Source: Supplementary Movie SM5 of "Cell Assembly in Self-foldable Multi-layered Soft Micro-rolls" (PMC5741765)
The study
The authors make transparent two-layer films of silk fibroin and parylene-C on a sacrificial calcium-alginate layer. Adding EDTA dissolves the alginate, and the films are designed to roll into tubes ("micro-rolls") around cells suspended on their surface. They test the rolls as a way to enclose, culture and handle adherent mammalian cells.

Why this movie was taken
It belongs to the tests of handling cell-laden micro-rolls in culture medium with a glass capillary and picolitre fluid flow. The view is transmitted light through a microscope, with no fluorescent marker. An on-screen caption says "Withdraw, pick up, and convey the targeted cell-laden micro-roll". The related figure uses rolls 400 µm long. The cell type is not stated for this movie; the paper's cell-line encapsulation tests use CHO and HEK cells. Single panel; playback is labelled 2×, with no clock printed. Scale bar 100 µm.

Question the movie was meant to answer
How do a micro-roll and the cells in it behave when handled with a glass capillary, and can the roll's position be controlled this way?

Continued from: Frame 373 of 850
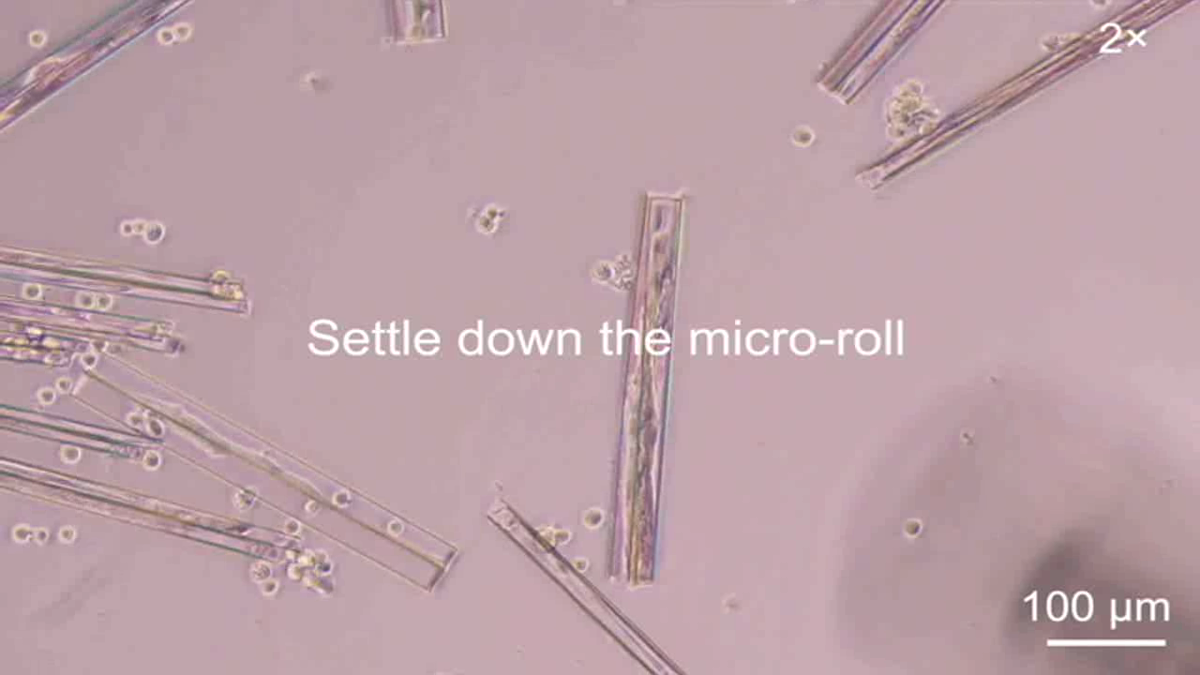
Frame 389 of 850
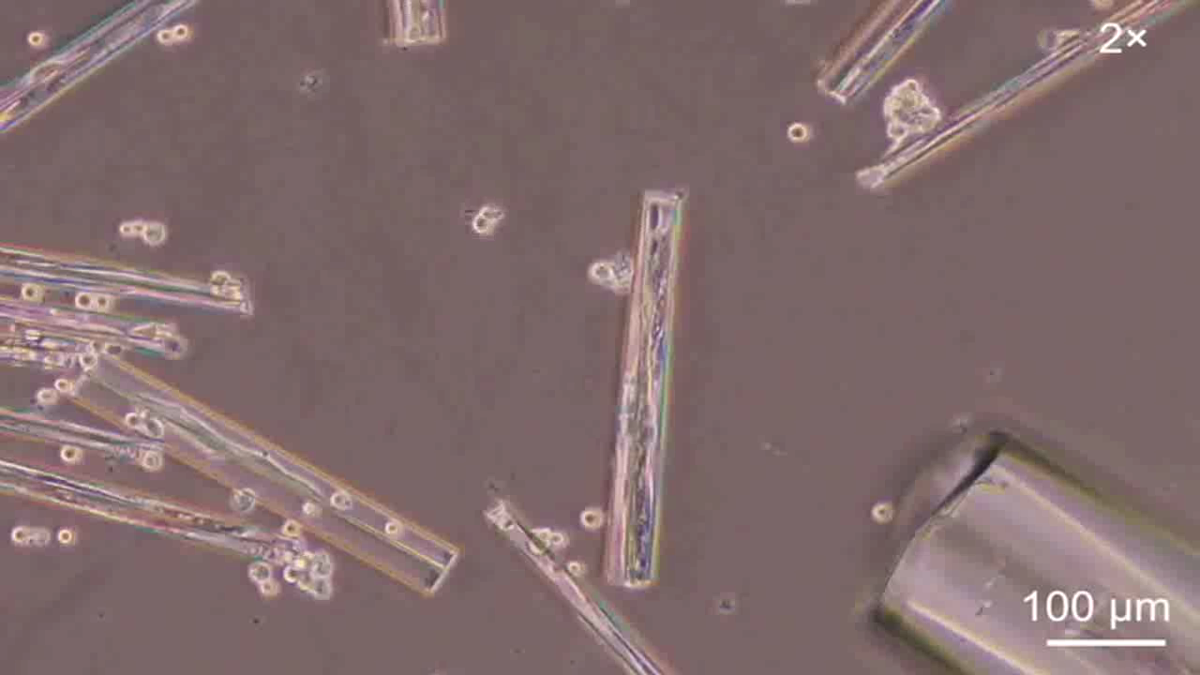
The capillary has come down close to the dish floor, with the carried roll waiting inside it. The descent is quick, but one intermediate frame catches the glass partway down, so it is a real movement. With the glass sharp, a faint streaked body with a bright end, partly obscured, lies well back along its lower side, roughly 150 µm behind the rim; this is probably the roll, although its contents cannot be read. Two small rounded bodies and some other material now cling at the rim, which looked clean just after pickup. They could be cells or debris, so some loss from the roll or knot during transport is possible.

A weakly held cell registers the descent: the lone rounded cell that lay under the capillary's shadow now sits about 30 µm further out, just beyond the mouth. Two specks near the rim shift only about 5–10 µm, and more distant cells and rolls barely move. This local outward displacement fits medium pushed aside by the glass, though a small outflow or contact is possible.

Afterward the lone cell stays put, so no sustained release flow is detectable yet. The central roll keeps its position and contents, and is therefore a resident neighbour, not the delivered roll. The brighter cell rims accompany a change of illumination across the view and say nothing about cell health.

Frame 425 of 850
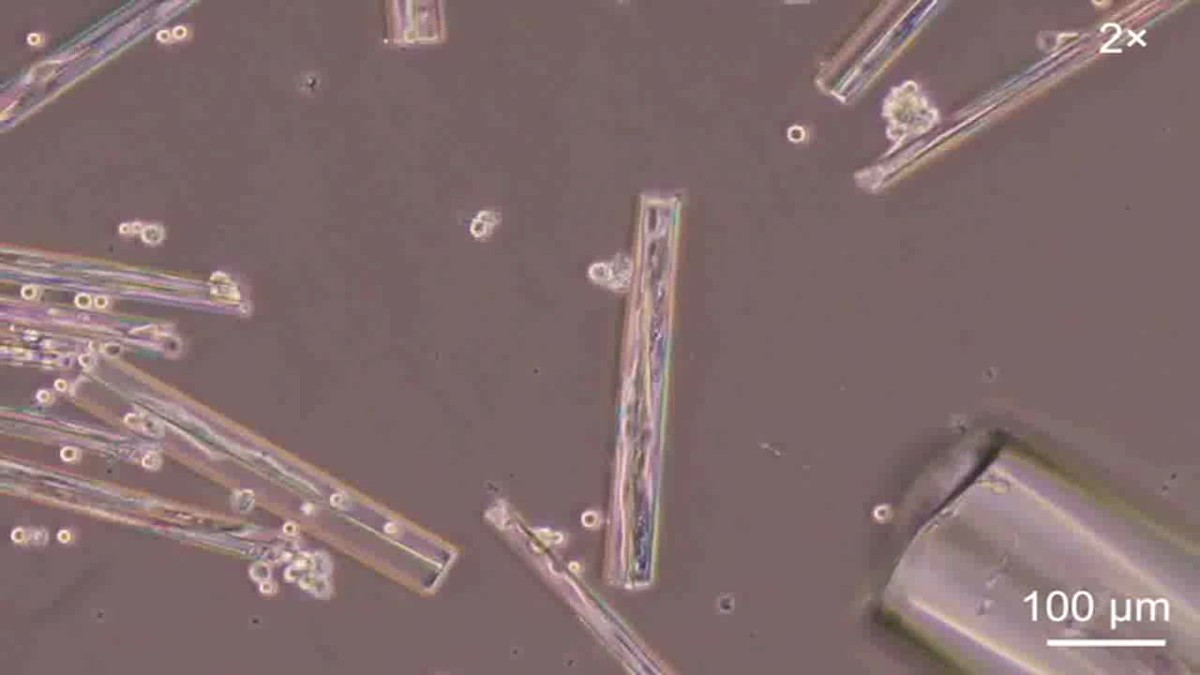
The system is still paused before release: the streaked body that is probably the carried roll keeps its place in the glass, and nothing on the dish responds to the capillary. The lone rounded cell just outside the mouth is the most sensitive flow marker here, and it holds its place, as do the nearby specks. There is therefore no detectable outflow at the floor, and the earlier outward jump was a brief disturbance rather than the start of sustained release.

The neighbouring rolls, their attached clumps and the free pairs also keep their positions and grouping. Cell rims brighten and the streaks in the rolls blur, then partly sharpen again, all together; this is refocusing, not rounding, spreading or rearrangement. The rounded bodies at the capillary rim turn bright at the same time and stay attached. In the widest neighbour, the long wavy line changes contrast with focus and runs along the roll, so it is probably a film edge or fold; the few discrete round bodies are the better evidence for cells in or on that roll.

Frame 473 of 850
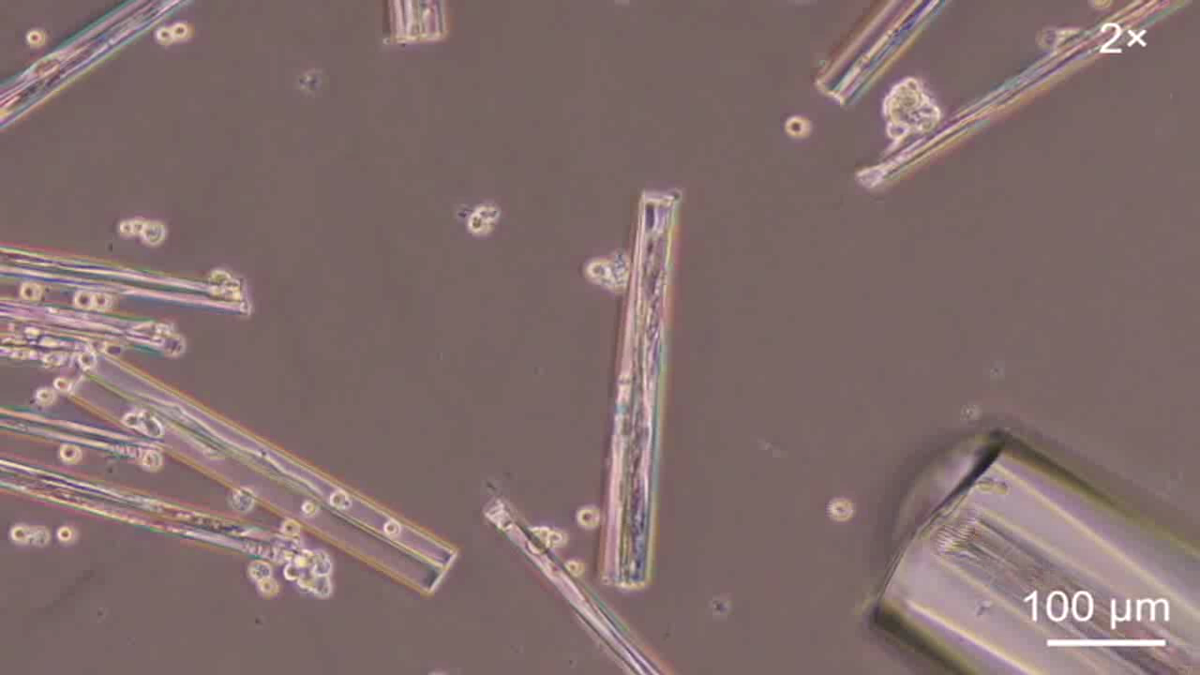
Release is now beginning: outflow from the capillary is driving the roll, with any cells it still holds, back toward the mouth. Nothing responds for most of the interval. Then the lone rounded cell outside, the sensitive flow marker, moves about 12 µm outward and a further 20–25 µm, speeding up, while a speck at the rim is pushed roughly 15 µm. At the same moment the streaked body resting in the glass starts to move, and its leading end advances well over 100 µm to about 20 µm inside the opening. This matched response makes it almost certainly the carried roll, end-first and roughly along the capillary's axis. The tube is longer than the capillary is wide and could not easily turn round inside, so the end that entered last is probably leading. The rounded bodies at the rim do not move with it.

The weakly held cell moves far more than the central roll and more distant pairs, which shift only a few micrometres. This fits a jet that weakens as it spreads, acting on bodies with different weight and attachment. The roll still looks straight, but its fine striping is probably a motion artefact, so cell retention cannot be judged yet.

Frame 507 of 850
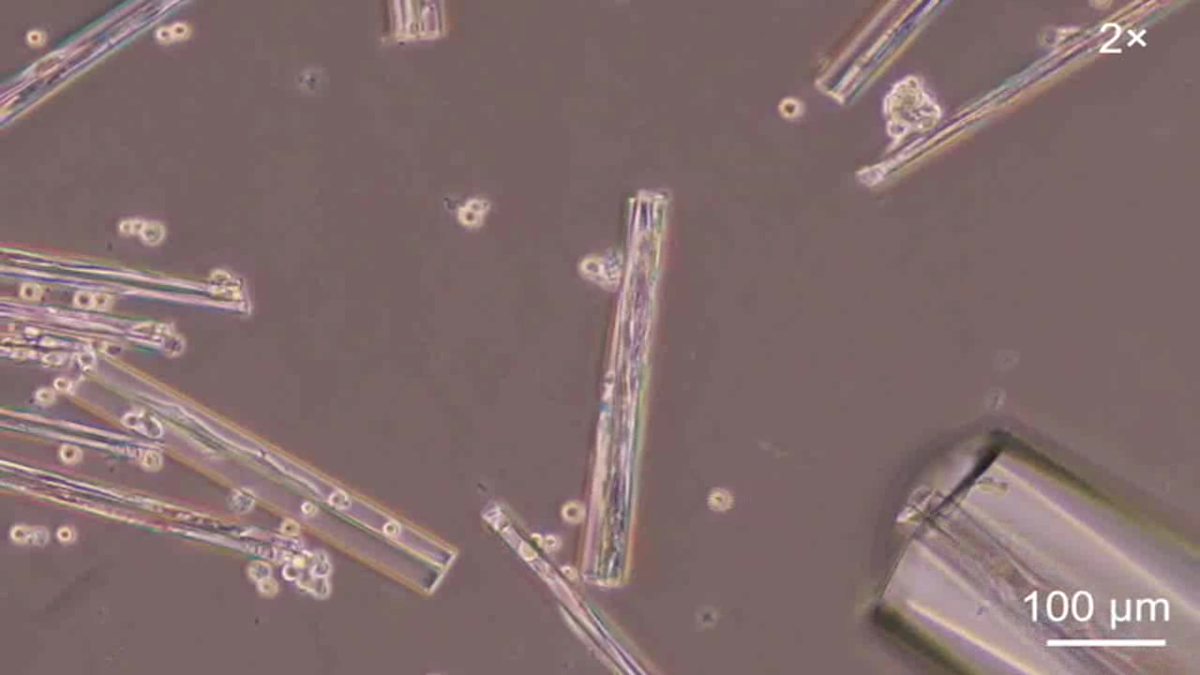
Outflow continues, but the carried roll has stalled at the capillary rim. Its leading end advances about 45 µm early, then stops, while the lone rounded cell outside keeps moving for about 100 µm at a fairly steady pace. The jet therefore has not stopped; the roll is more likely catching on the glass edge or the dish. The fine striping vanishes as it stops, confirming a motion artefact. Its end now shows a bright, lobed outline that could be cells or film edge. No cells are seen leaving it.

The jet also pushes bodies farther away. The central neighbouring roll shifts sideways about 10 µm at its far end and 18 µm at the end nearer the jet, its contents and attached cells travelling with it, so it is only loosely held to the dish; its altered streaks suggest it also turned slightly about its long axis. Free single cells move roughly 12–16 µm, whereas the large clump and the grouped rolls barely shift. Releasing one roll therefore disturbs its neighbours, which limits positional control.

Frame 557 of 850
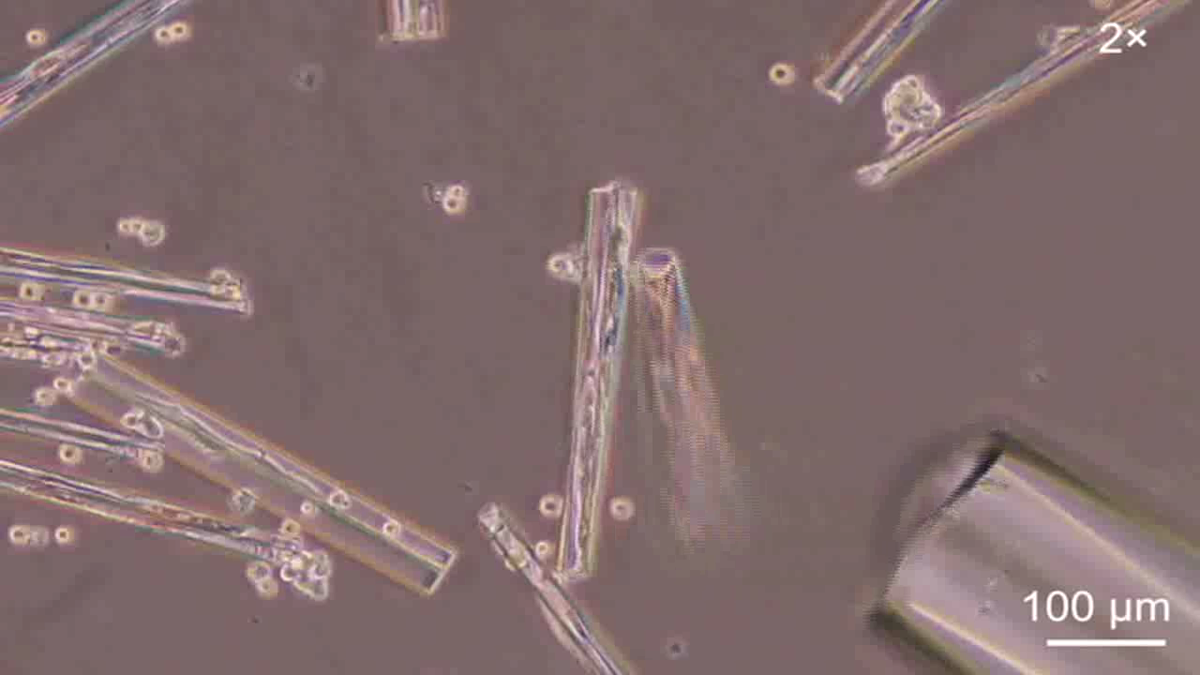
The carried roll, with any cells it still holds, breaks free of the capillary and is ejected. For most of the interval it stays caught at the rim, where its end turns or tilts until a round, open mouth shows, suggesting that reorientation freed it. It then shoots out, its leading end travelling about 300 µm, most of it within two frames, to lie beside the central roll, and its body turning roughly 45–50° away from the capillary's axis. The lone cell outside moves only about 10 µm during that jump, with no surge, so catching, rather than weak outflow, probably delayed release. The roll probably rode the faster core of the jet while the cell sat in slower fluid near the dish.

The trailing half is smeared, so it is probably still swinging or tilted above the floor. No cells are seen spilling, but blur hides its contents. The rounded bodies at the capillary rim stay behind.

Before this, the central roll slides another 15–20 µm sideways with its attached cells, its streaks changing as if it rolls on its axis. At the ejection, the end nearest the new roll roughly doubles its speed, moving about 11 µm in six frames, while the free cells keep their earlier pace. The arriving roll therefore probably pushes its neighbour, directly or through the medium it displaces.

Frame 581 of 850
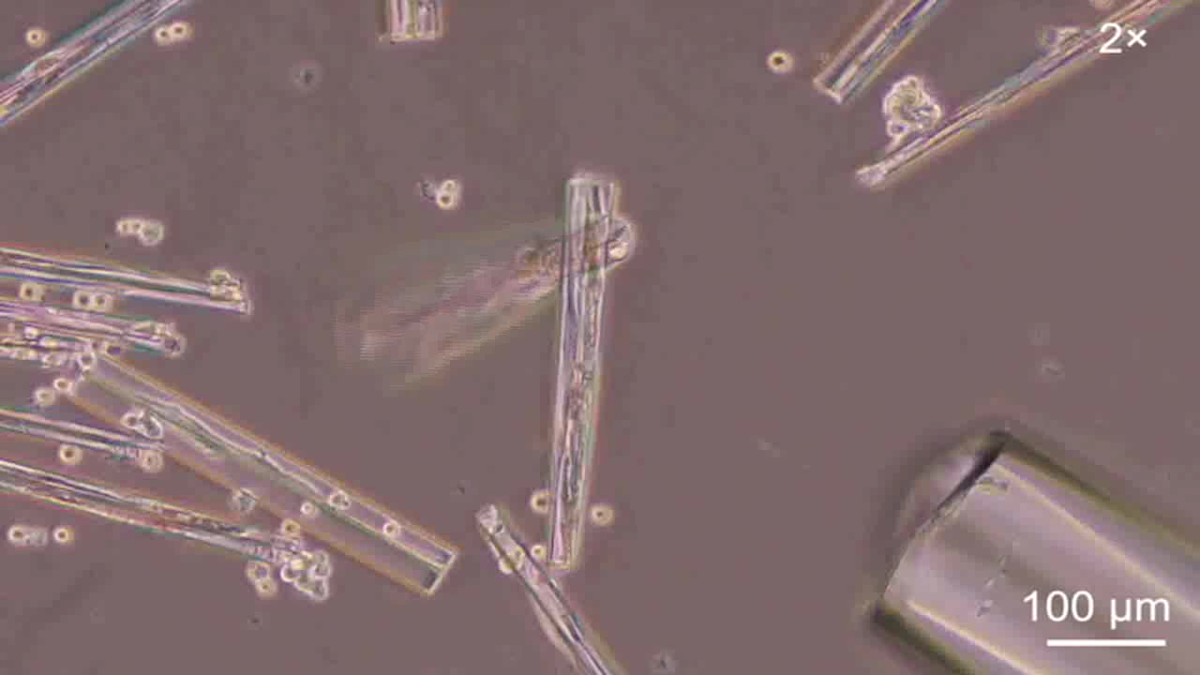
The delivered roll pivots about its low leading end, probably driven by jet flow on a raised, free trailing half. The leading end stays beside the far end of the central roll, shifting only about 35 µm, while the trailing end sweeps across that roll to its opposite side. Most of the turn comes early, about 70°; it then falls back, swings further and falls back again, so flow or contact is rocking the roll rather than settling it. The trailing half stays blurred even when the swing pauses, and the roll spans only about 200–250 µm, so it is tilted steeply, as suspected, and probably passes above its neighbour.

The central roll keeps moving away from the jet, carrying its attached cells. The end beside the delivered roll travels roughly 15–25 µm, nearly all of it during the sweep, and then stops, while the other end moves about 10–15 µm. Nearby single cells shift 9–18 µm and slow over the same period, so the jet is fading too. The faster adjacent end fits a push from the delivered roll, by contact or displaced medium, added to the outflow. No cells are visibly knocked off. The delivered roll's mouth holds bright material, cells or film edge; retention remains unresolved. Delivery to the area works, but orientation is not yet controlled.

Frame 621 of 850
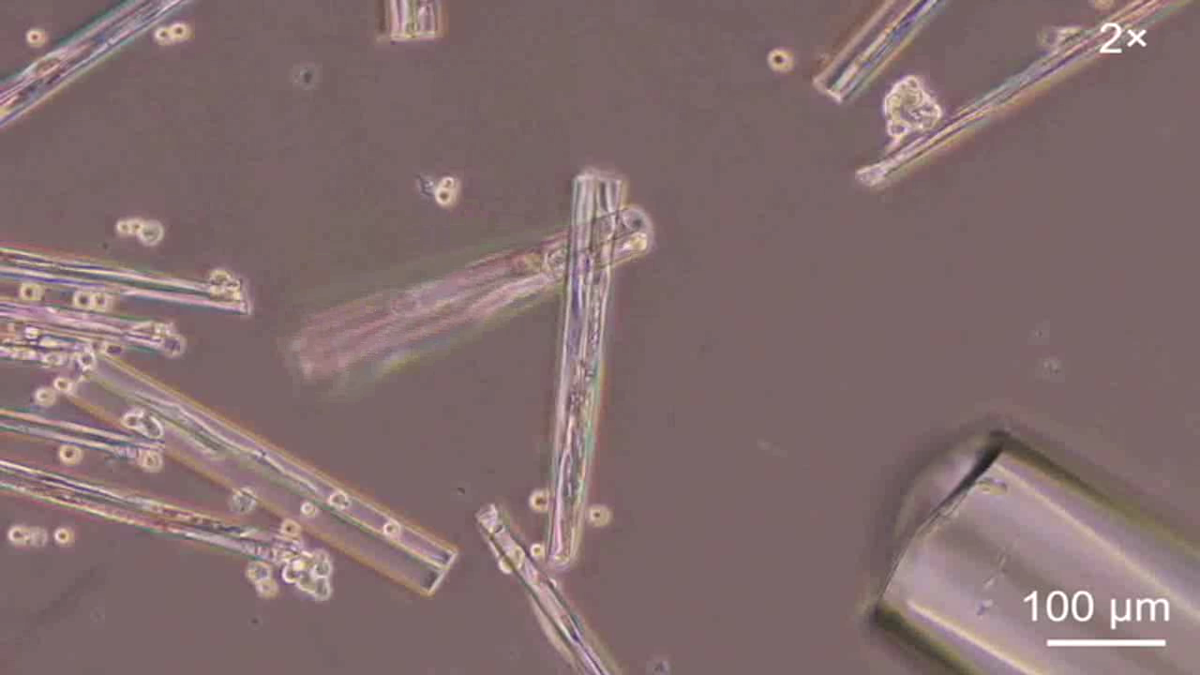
The delivered roll is settling toward the dish as the outflow fades. Its visible length grows from about 260 to 325 µm and streaks emerge along its trailing half, so that half is probably sinking toward the focal plane, although its blurred tip shows it is still raised. On the way down the roll rocks back and forth several times by about 5–10°, as a nearly free body pivoting on its low end and rocked by weak residual flow might.

Nearby free cells shift only about 2 µm, yet the low end slides some 15–20 µm, pushing farther past the central roll, whose adjacent end also moves about 5 µm the same way while its other end barely moves. This local pivot suggests that the rolls now touch.

A bright, round body at the delivered roll's mouth moves with it and may be a cell or film edge. The refractile cluster at the crossing does not belong to the delivered roll: it stays on the flank of the central roll, where cells were attached before the delivery. No cells visibly leave, but the blurred half cannot be judged.

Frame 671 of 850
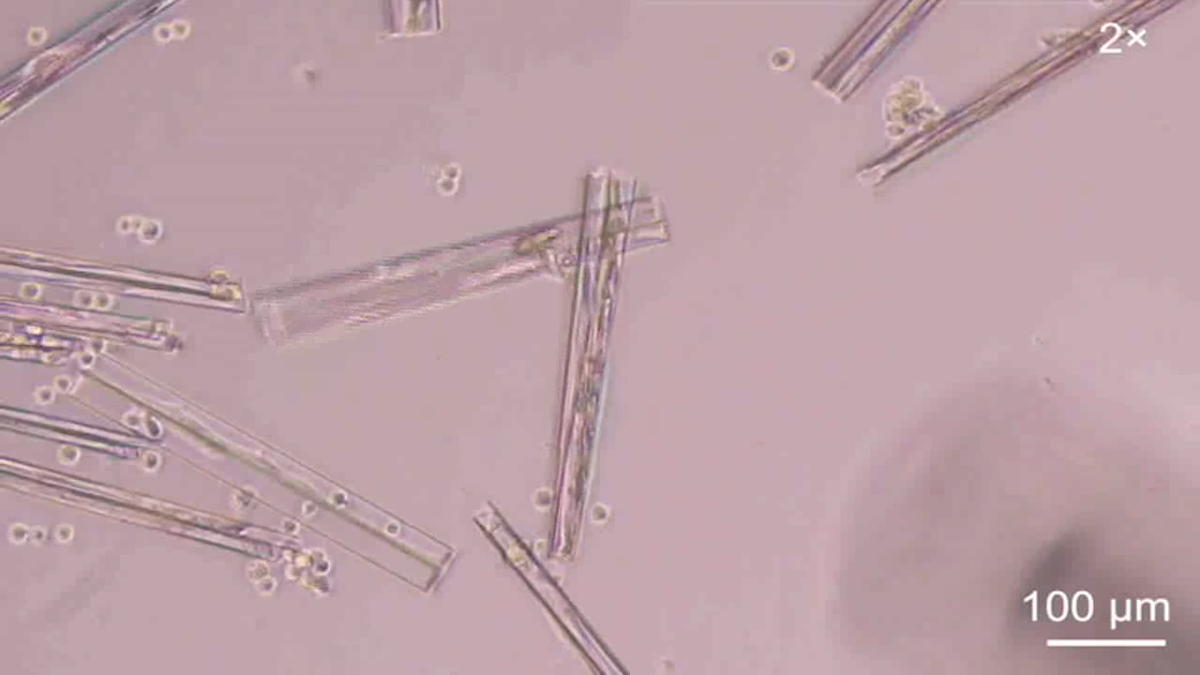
The delivered roll is swung once more as the capillary is lifted away, and then sinks. Within about ten frames of the lift its raised half dips, sweeps back by roughly 20° and returns most of the way, while the weakly held cells on the floor stay put. The lift probably stirs the medium above the floor, where only the raised half can feel it, although a sudden change in tilt could add to the apparent swing. After that the movement is slow, within about 6°, as expected of a light tube sinking under its own weight with little outflow left.

The raised half sharpens once this swing dies down, and its visible length grows from about 320 to 355 µm. That approaches the length before capture, so the film was not visibly shortened or kinked by handling; slight blur at the far end suggests a small remaining tilt. The low end slides another 15 µm or so past the central roll, whose adjacent end shifts several micrometres with it, supporting contact between them.

An elongated refractile body near the crossing travels with the delivered roll, so some cells probably remain inside; the rounded cluster next to it stays with the neighbour. The round body I took for a cell at its mouth now looks more like film edge. Much of the lumen appears clear, suggesting sparse or uneven filling, but changed contrast prevents a judgement of cell loss.

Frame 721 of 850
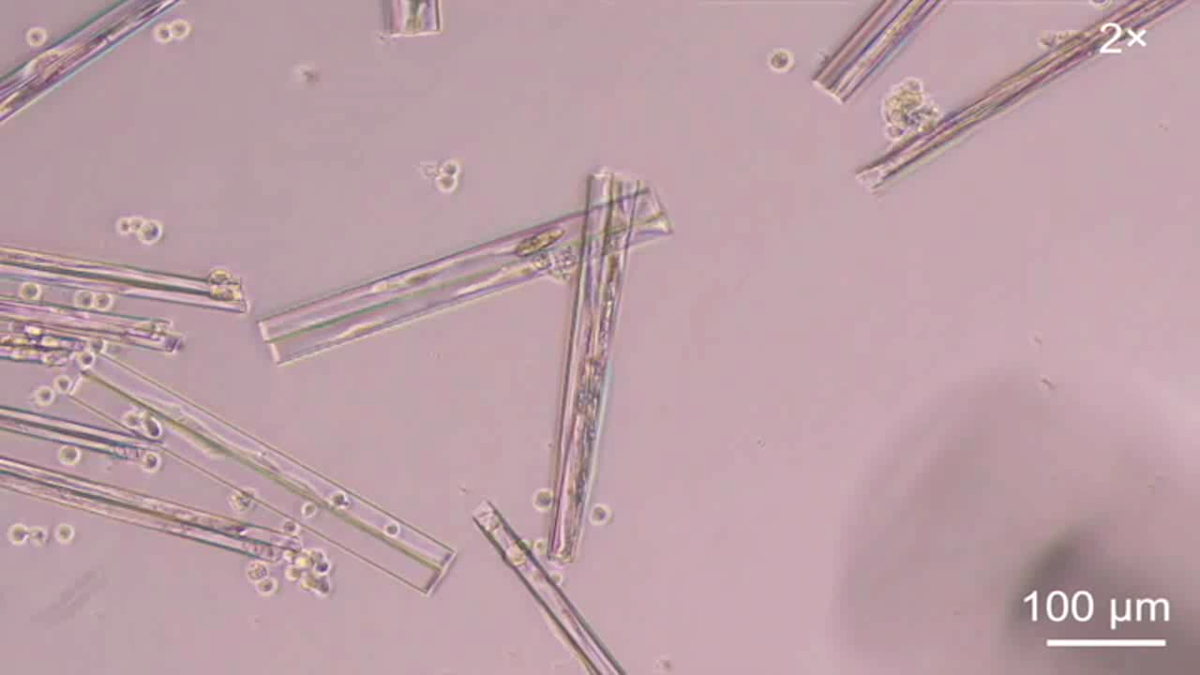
The delivered roll has come to rest, most likely with its raised half now on or very near the dish floor. Early on, its far end swings about 20 µm, turning the roll roughly 4–5°; the movement then fades to almost nothing while that end keeps sharpening into two crisp walls. Free cells and the central roll hold their places, so this was gravity finishing the settling. The roll stays straight at about 350 µm, still crossing its neighbour, so transfer to the area succeeded but separation and orientation were not controlled.

With both walls in focus, the tube is about 40 µm wide, compared with about 30 µm before pickup. The film may have loosened by partly unrolling, or it may be flattened and seen from another side; a different roll is also possible.

An elongated refractile body about 40 µm long lies in the lumen about 100 µm from the leading end, where a similar darker body was visible while the roll was caught at the rim. It is probably a retained group of cells. Bright wavy patches along the walls could be cells or film folds, and the long straight line is probably a film edge. The rounded bodies beside the crossing are the neighbour's own attached cells. Large clear stretches remain, so cells were either lost or never filled the roll as fully as I first thought.

